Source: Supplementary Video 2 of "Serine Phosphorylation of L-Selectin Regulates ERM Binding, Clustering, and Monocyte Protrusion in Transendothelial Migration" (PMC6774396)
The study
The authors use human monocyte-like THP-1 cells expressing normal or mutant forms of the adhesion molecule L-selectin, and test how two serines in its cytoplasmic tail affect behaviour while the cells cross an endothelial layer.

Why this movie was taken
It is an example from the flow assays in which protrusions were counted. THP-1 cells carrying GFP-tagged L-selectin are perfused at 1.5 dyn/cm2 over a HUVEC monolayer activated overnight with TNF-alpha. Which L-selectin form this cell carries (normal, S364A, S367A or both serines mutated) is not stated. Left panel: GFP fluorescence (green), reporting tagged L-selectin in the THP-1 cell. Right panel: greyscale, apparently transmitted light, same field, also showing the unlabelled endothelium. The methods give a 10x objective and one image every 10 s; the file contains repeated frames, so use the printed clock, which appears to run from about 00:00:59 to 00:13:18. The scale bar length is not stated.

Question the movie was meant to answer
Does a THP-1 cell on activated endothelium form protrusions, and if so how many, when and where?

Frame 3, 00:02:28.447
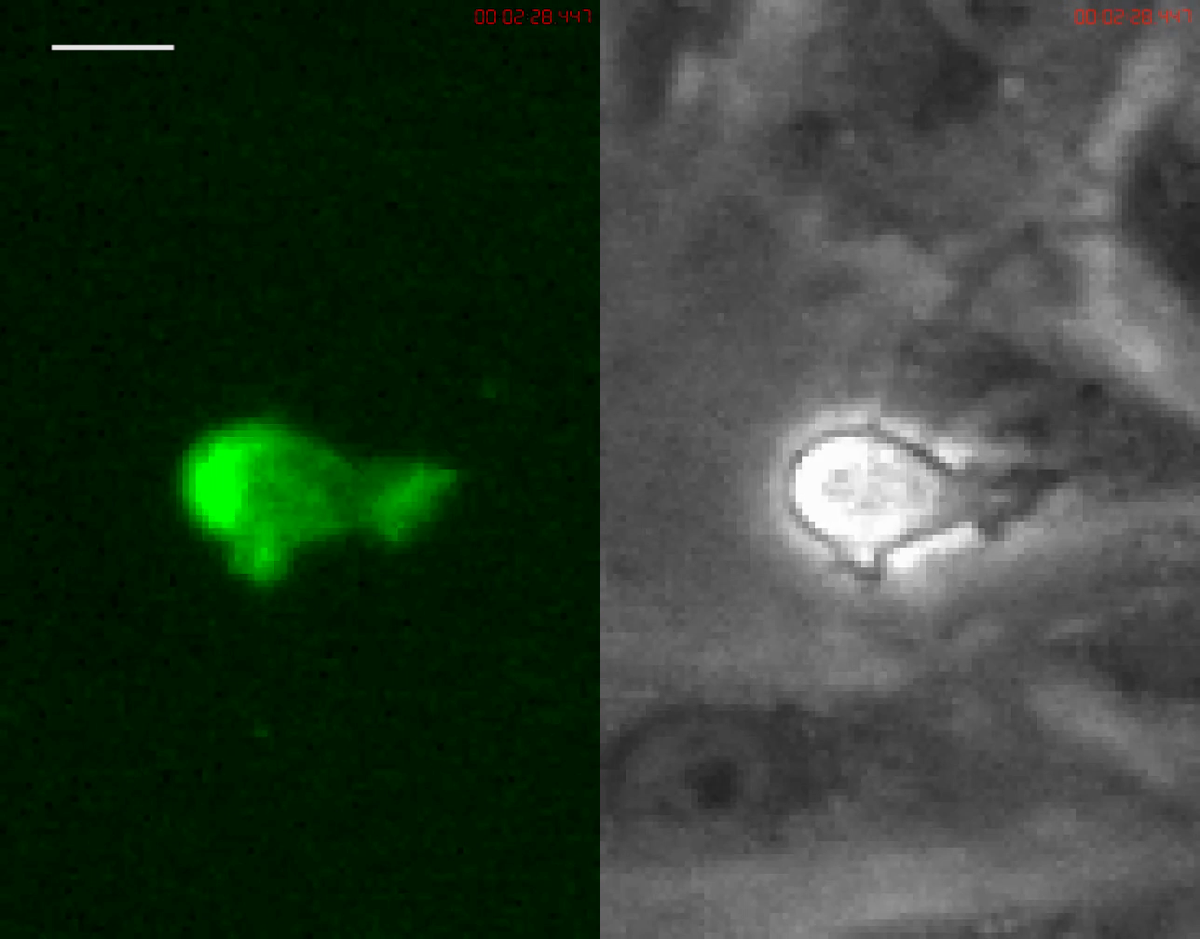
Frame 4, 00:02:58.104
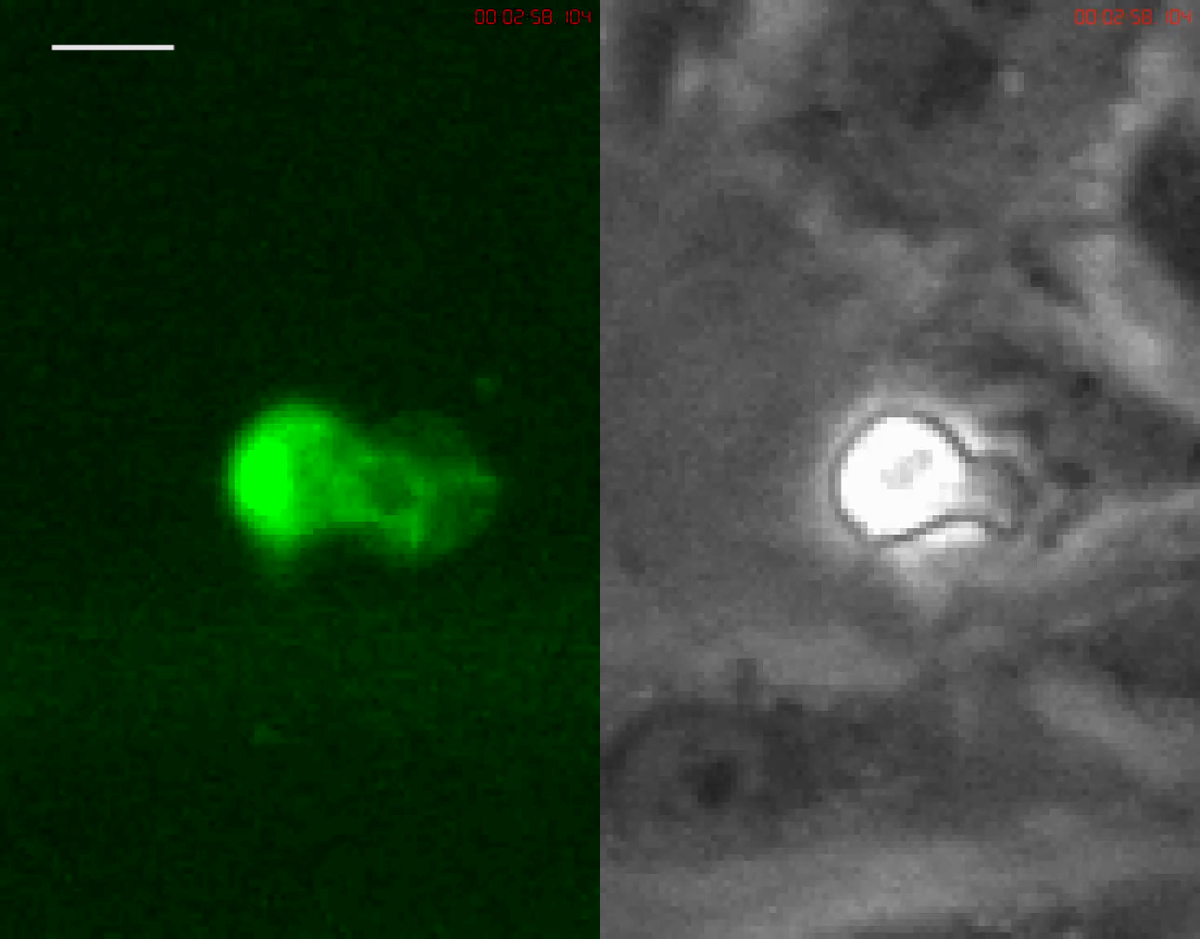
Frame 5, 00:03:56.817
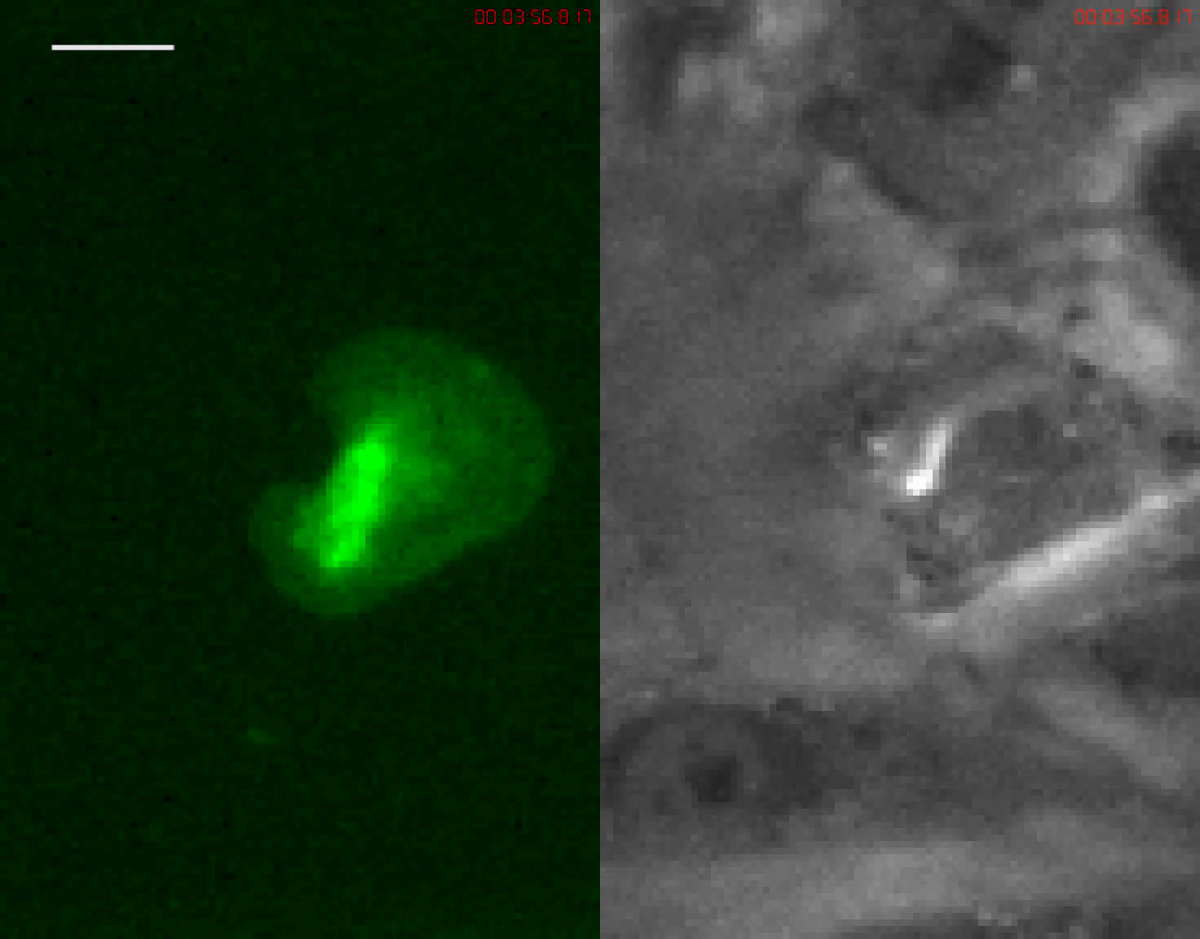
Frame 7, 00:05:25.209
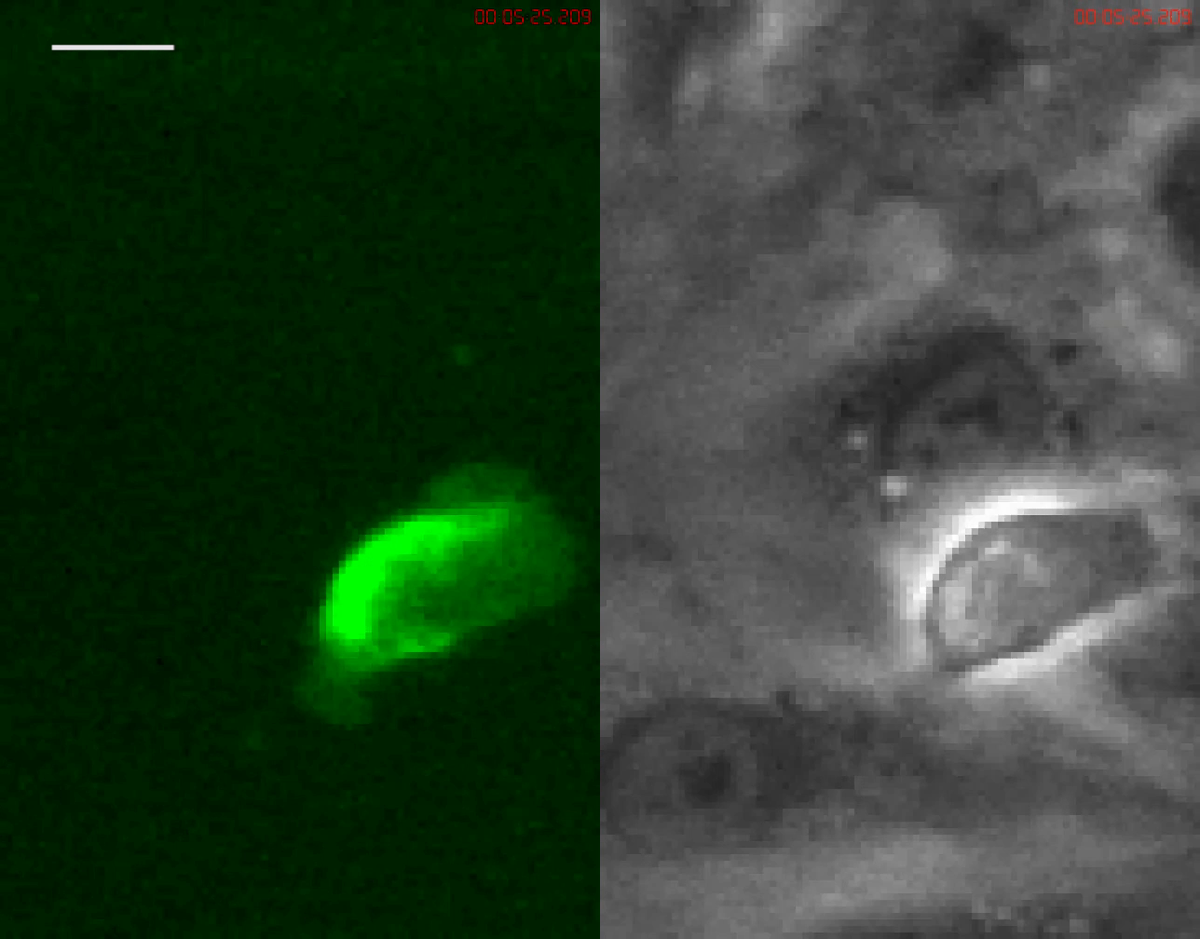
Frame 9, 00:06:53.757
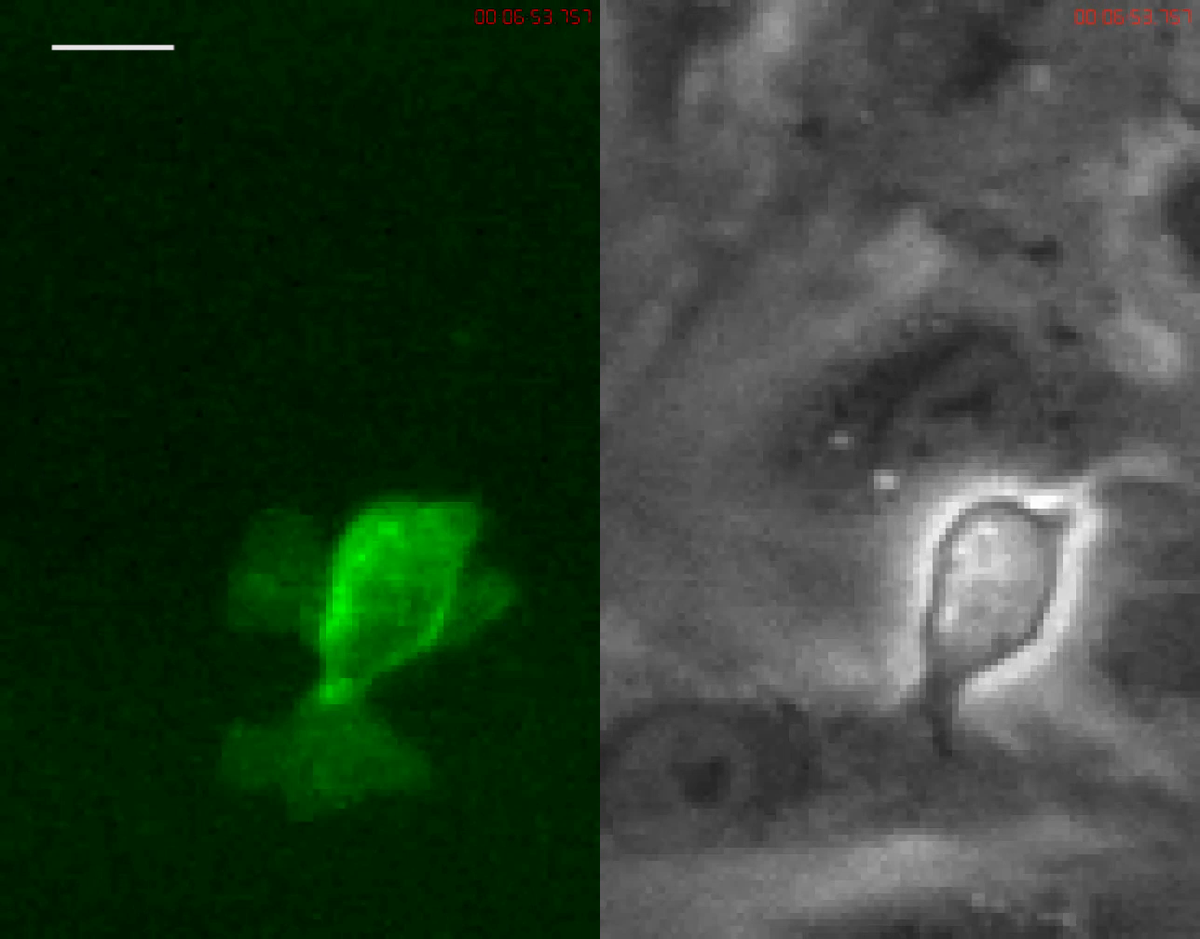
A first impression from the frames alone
The monocyte changes from a refractile sphere to a thin sheet and back to a thick body within about three minutes. Frames: the cell is round and refractile at 02:28 to 02:58. It is a thin sheet with no visible body at 03:57 to 04:26, and a haloed, outlined body again at 05:25, displaced from its first site. Established: loss and return of phase brightness is used elsewhere to score crossing and reverse crossing. Inference: this may be aborted diapedesis, a brief stay under the endothelium followed by reverse transmigration, or flattening on top. A reversal this fast means that a single-time score could call the cell transmigrated at one moment and not transmigrated at the next.

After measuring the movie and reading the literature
White blood cell flattens, then thickens again
One monocyte-like cell that had just landed on a vessel-lining layer flattened within a minute, lost the bright look often used to tell that a cell is still on top, and stood up again within about two and a half minutes; it probably did so on top of the layer, but the images cannot prove that it had not briefly gone underneath.

The side of the endothelium cannot be tested: there are no optical sections and no junction label. What is seen is a shape change in one cell.

A THP-1 cell lands as a bright body with ruffles at its right side (02:28-02:58). At 03:57 and 04:26 the body is gone in phase: bright pixels within the GFP footprint fall from about 14,000 to about 2,000 while the footprint grows 40%. At 05:25 a haloed, elongated body is back, less than one scale-bar length away. Total GFP is roughly conserved and the reference field is stable, so focus, lamp change and cell exchange do not explain it. The 90 frames are 18 unique ones looped, so n = 1. A GFP ridge and a phase-bright arc persist, so it was never a uniform sheet. The flat state lasted 29.5-147 s.

Loss of brightness is not peculiar to this cell. Video 3's cell dims and partly recovers while keeping its outline, and Video 4's darkens progressively. Abrupt loss of the outlined body with return is 1 of 3 cells.

I favour apical spreading (0.68). Ruffling starts while the whole body is on top. The flat cell overlies the endothelial nucleus with its own granules and rim. In a texture test with distant nulls, the endothelium under the sheet is not recognisable above chance in 2 of 2 frames, while under later protrusions it is in 8 of 8 frames, f11-f18, at the coarse scale. Against this: f9 and f10 protrusions fail, f14 and f16 fail at the fine scale, several matches sit at the shift limit, and f5 partly matches f7. A thick cell might also mask texture from below. A partial aborted breach (0.19) stays open; full crossing and return (0.09) would be far faster than published dwell times.

The practical point is sound but narrow. Protocols call a phase-dark monocyte transmigrated and a return to brightness reverse crossing. A brightness-only rule could score this cell across at 04:26 and back at 05:25. Those protocols also use a shape-changed class or require movement back over a junction. The source paper counts GFP protrusions at 6, 15 and 25 min (Fig 6), so the flat stage would not normally enter its plots.

The paper's introduction already describes apical spreading and protrusion-retraction. What remains new is one timed example, of unknown frequency, cause and L-selectin form, useful as a caution about phase-only scoring.

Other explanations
1. Partial, aborted breach: a lamella goes under the right-hand cell while a ridge stays in the gap, then withdraws (0.19). FOR: GFP bar divides two lobes like a waist; right lobe bounded by a bright endothelial ridge; f5-f7 texture match 0.50. AGAINST: sheet has its own phase texture and covers the nuclear region. Not testable here.
2. Whole-cell crossing and return (0.09). FOR: bright-to-dark-to-bright is how others score it. AGAINST: at most 147 s in all; published dwell median about 25 min or return from 45 min, though slow sampling in those studies could miss brief events.
3. Passive flattening by flow or endothelium (0.03): flow is on, but recovery happens under nominally constant flow; flow direction not established.
4. Focus, splice or replacement by another cell (0.01): against, static field, conserved GFP, one overlapping object.

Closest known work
Nearest: PMC11577181 (opened): phase flow assay; round bright = adhered, non-round and possibly part-bright/part-dark = shape-changed, phase-dark = transmigrated. Same: the phase rule and a recognised spread state. Left as new: one cell going to a body-less flat state and back within 147 s.
PMC13403075 (opened): monocytes on TNF-activated HUVEC; phase-dark then bright/grey again, with movement back over a junction, = reverse crossing; median dwell about 25 min. Differs: far slower, primary monocytes.
PMC12523990 (opened): reverse crossing tracked at 10x, starting after 45 min.
PMC6051341 (opened): same group's THP-1 protrusion scoring; no flatten-and-return event in passages read.
PMC4956249 (abstract only): JAM-C interference allows reverse crossing.

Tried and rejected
Loop check: five identical cycles, so n = 1. Focus/illumination: excluded. First texture tests had wide searches, high nulls and shifts at limits; replaced by a check, which supports the apical reading with the exceptions listed. GFP per area does not separate sheet from protrusions (41-46 grey levels), so it gives no height information. The fixed 2x-field threshold failed for Video 4; a check corrected my first statement that only this cell darkens. Outline solidity (0.90-0.93 sheet, 0.71-0.76 in f9-f14, but 0.81-0.89 in f15-f18) does not separate sheet from all later frames and was dropped as evidence. Absolute size not used: bar unlabelled.

